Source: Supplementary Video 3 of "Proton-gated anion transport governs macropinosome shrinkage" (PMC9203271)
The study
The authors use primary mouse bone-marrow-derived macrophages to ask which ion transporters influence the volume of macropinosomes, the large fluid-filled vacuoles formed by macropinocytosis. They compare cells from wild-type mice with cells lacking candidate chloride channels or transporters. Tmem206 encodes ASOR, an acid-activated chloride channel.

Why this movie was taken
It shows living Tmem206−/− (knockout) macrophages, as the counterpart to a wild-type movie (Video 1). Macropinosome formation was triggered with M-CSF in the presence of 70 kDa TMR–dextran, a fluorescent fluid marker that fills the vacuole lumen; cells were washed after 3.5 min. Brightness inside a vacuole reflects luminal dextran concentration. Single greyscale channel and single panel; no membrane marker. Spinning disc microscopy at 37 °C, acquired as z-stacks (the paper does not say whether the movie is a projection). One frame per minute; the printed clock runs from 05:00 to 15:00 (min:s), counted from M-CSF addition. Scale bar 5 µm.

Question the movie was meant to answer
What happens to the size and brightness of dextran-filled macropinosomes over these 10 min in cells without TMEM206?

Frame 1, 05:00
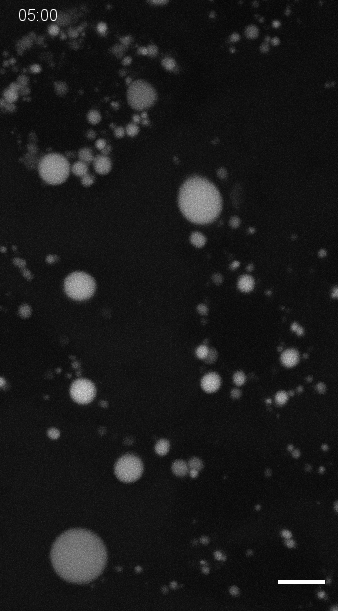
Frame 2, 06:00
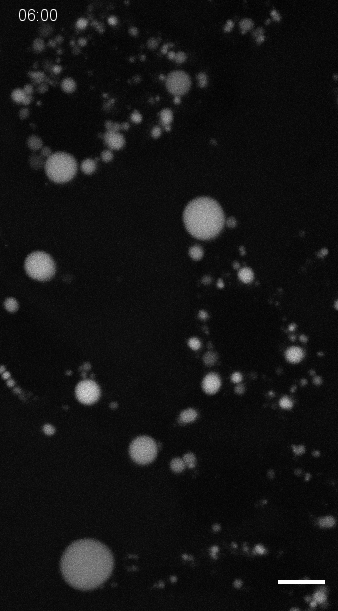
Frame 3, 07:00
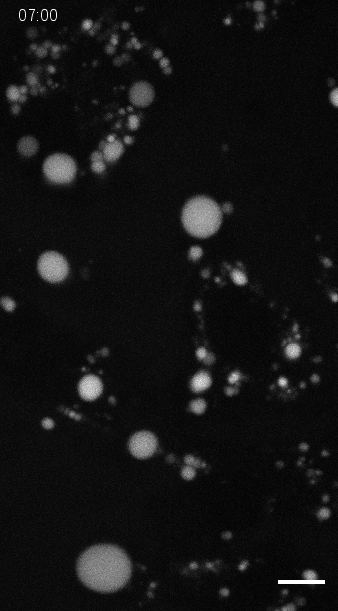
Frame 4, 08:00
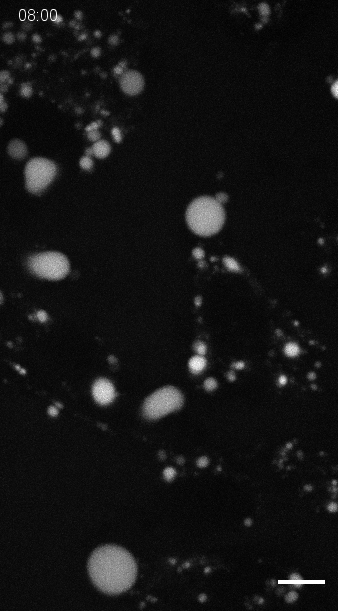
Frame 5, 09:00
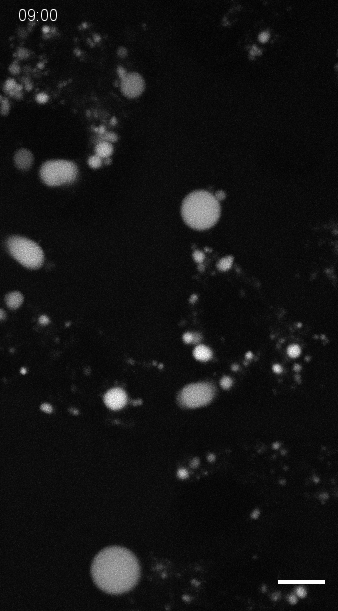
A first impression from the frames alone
Vacuoles lose about half their fluid yet stay nearly round, so membrane must leave with almost no lumen. Seen: the largest narrows from about 5.7 to 4.7 µm and brightens about 1.8-fold, so brightness times volume is nearly constant. The second-largest ends near 3.3 µm. Both stay close to round, with only brief squeezed or angular outlines. Established: at fixed membrane area a vacuole losing water becomes floppy, and macropinosomes can shed membrane through tubules. Inference: if both stay spherical, the largest must shed about a third of its surface and the second-largest nearly half, while the largest keeps almost all its dextran. No large dextran-filled tubule is seen on the largest. Carriers may therefore be too thin to hold or show 70 kDa dextran, and they appear to work without ASOR. Flattening in depth could instead hide surplus membrane.

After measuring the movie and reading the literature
Shrinking vacuoles stay round, so membrane must leave
In one movie of macrophages lacking the ASOR chloride channel, the two largest fluid-filled vacuoles lose about half their volume yet look round, so about a third or more of their smooth surface must be removed or folded away, as reviews already describe; no membrane was imaged, so its route is untested.

What is untested comes first: no membrane was imaged in this movie, frames are a minute apart, and depth is not shown. Where the membrane goes is therefore inferred.

A vacuole that loses water must also lose, fold or hide membrane. The reader saw the two largest vacuoles in ASOR-knockout macrophages shrink while staying round, and inferred that membrane leaves with almost no lumen. The observation holds for both (2 of 2). The largest goes from 5.70 to 4.69 µm; its volume falls to 0.56, brightness rises about 1.75-fold without saturation, and brightness times volume ends at 0.97. The second ends at 0.37 of its volume. Neither exceeds an aspect ratio of 1.14.

Extending it weakens it. All six knockout vacuoles tracked shrink and brighten, but only three stay at 1.15 or below, and only the largest keeps its product near one; five end at 0.60-0.78. Saturation affects some of these and blur explains part of the fall, but the second vacuole is already at 0.77-0.87 before saturation. Some dextran loss there is possible.

Smooth flattening does not save the membrane. If dextran is conserved, the largest vacuole's area falls to about 0.69 whatever its starting depth. The missing third must be removed, or held in folds and tubules too fine for this image.

Dextran-excluding carriers are not supported. Tubules of 50 nm inner radius would take 0.85% of starting volume and 250 nm ones 4.3%, within the scatter. Filled 50 nm tubules would be close to noise.

It is not a knockout effect: 2 of 3 wild-type vacuoles show the same geometry within two to three minutes. In the GFP movie one of two rims could be fitted; the labelled channel becomes denser as area falls, which says nothing certain about total membrane.

The paper states the surface-volume argument, links shrinkage to BAR-domain tubules, reports slow shrinkage without ASOR, and models spheres whose area falls by budding. Its Figs 4 and 5 plot knockout volume and brightness: volume halves while mean brightness barely changes, so dextran is not conserved on that measure. The nearest opened paper, a review, says macropinosome tubules 'contain almost no luminal volume at all'.

Verdict: a correctly measured observation in two vacuoles; geometrically sound and already known. What is left is a small knockout budget that geometry predicts. Fast 3D imaging with a membrane dye would separate shed membrane from folds.

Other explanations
1. Smooth flattening in depth: does not rescue the area for the 2 vacuoles if dextran is roughly conserved; under 3%.
2. Surplus kept as fine wrinkles, collapsed folds, inward vesicles or attached tubules: not excluded, because the dextran outline cannot show them. Reviews predict transient crenation. As main store about 15%; as a passing stage, likely.
3. Carriers too thin to admit 70 kDa dextran: allowed, untested. With assumed optics a 1 µm tubule of 50 nm inner radius would give about 4-6 grey, signal-to-noise 3.4-4.9; at 30 nm it would be lost; at 100 nm it would be visible if present in a frame. One frame per minute misses brief ones.
4. Real dextran loss: the second vacuole's unsaturated product of 0.77-0.87 goes beyond the simulated blur, so some loss, or early measurement error, is possible there. This speaks against 'almost no lumen' in that vacuole.
5. Display or optics as the whole cause: under 5%. The brightness scale is assumed fixed. The paper analyses maximum projections, so brightness reads peak concentration. Bleaching would lower, not raise, brightness.
6. Unrepresentative vacuoles: the paper's knockout mean volume falls to about 50% while brightness stays near 100% (Fig. 4a-c) or rises to about 110-115% (read off Fig. 5f,g). That is a product near 0.5-0.6, against general dextran retention.

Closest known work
NEAREST: PMC7820182 (opened by passage search; review): a macropinosome of 0.5-5 µm can project fine tubules several microns long that 'contain almost no luminal volume at all', citing Kerr 2006 and Freeman 2020; water loss relieves tension and permits crenation and tubulation. Same: membrane leaves almost without lumen, coupled to shrinkage. Left as new: only a per-vacuole area and dextran budget for a few vacuoles in ASOR-knockout cells, which follows from geometry.
PMC9630563 (opened by passage search; review): TPC- and TMEM206-driven shrinkage, crenation, SNX-BAR recognition, tubulation. No budget in knockout cells.
PMC8325962 (opened by passage search): JIP4/Phafin2 recycling tubules on macropinosomes; JIP4 knockout suppresses them. Not about ASOR.
PMC9203271: the source.
Freeman et al. 2020 was not found as open full text; known here only through the above.

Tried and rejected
Smooth flattening: rejected for 2 vacuoles by spheroid geometry across starting depths. Saturation behind the largest vacuole's stable product: rejected; accepted as a limit for the second from frame 8. Knockout-specific effect: rejected, 2 of 3 wild-type vacuoles do it faster. Blur as the whole reason for low products in 5 of 6 knockout vacuoles: rejected with the middle optics setting, accepted as part. Dextran-poor carriers as a measured result: rejected. Tubule search on the largest: nearby puncta only, weak late. Automatic tracking of small vacuoles jumped targets and was redone by hand-set positions; some elongated frames may still include neighbours. Lower solidity of the second vacuole in frames 4-5 came from a touching vesicle. GFP-rim test: 1 of 2 usable; rise in rim density could mean retention or added channel, or late exposure effects.

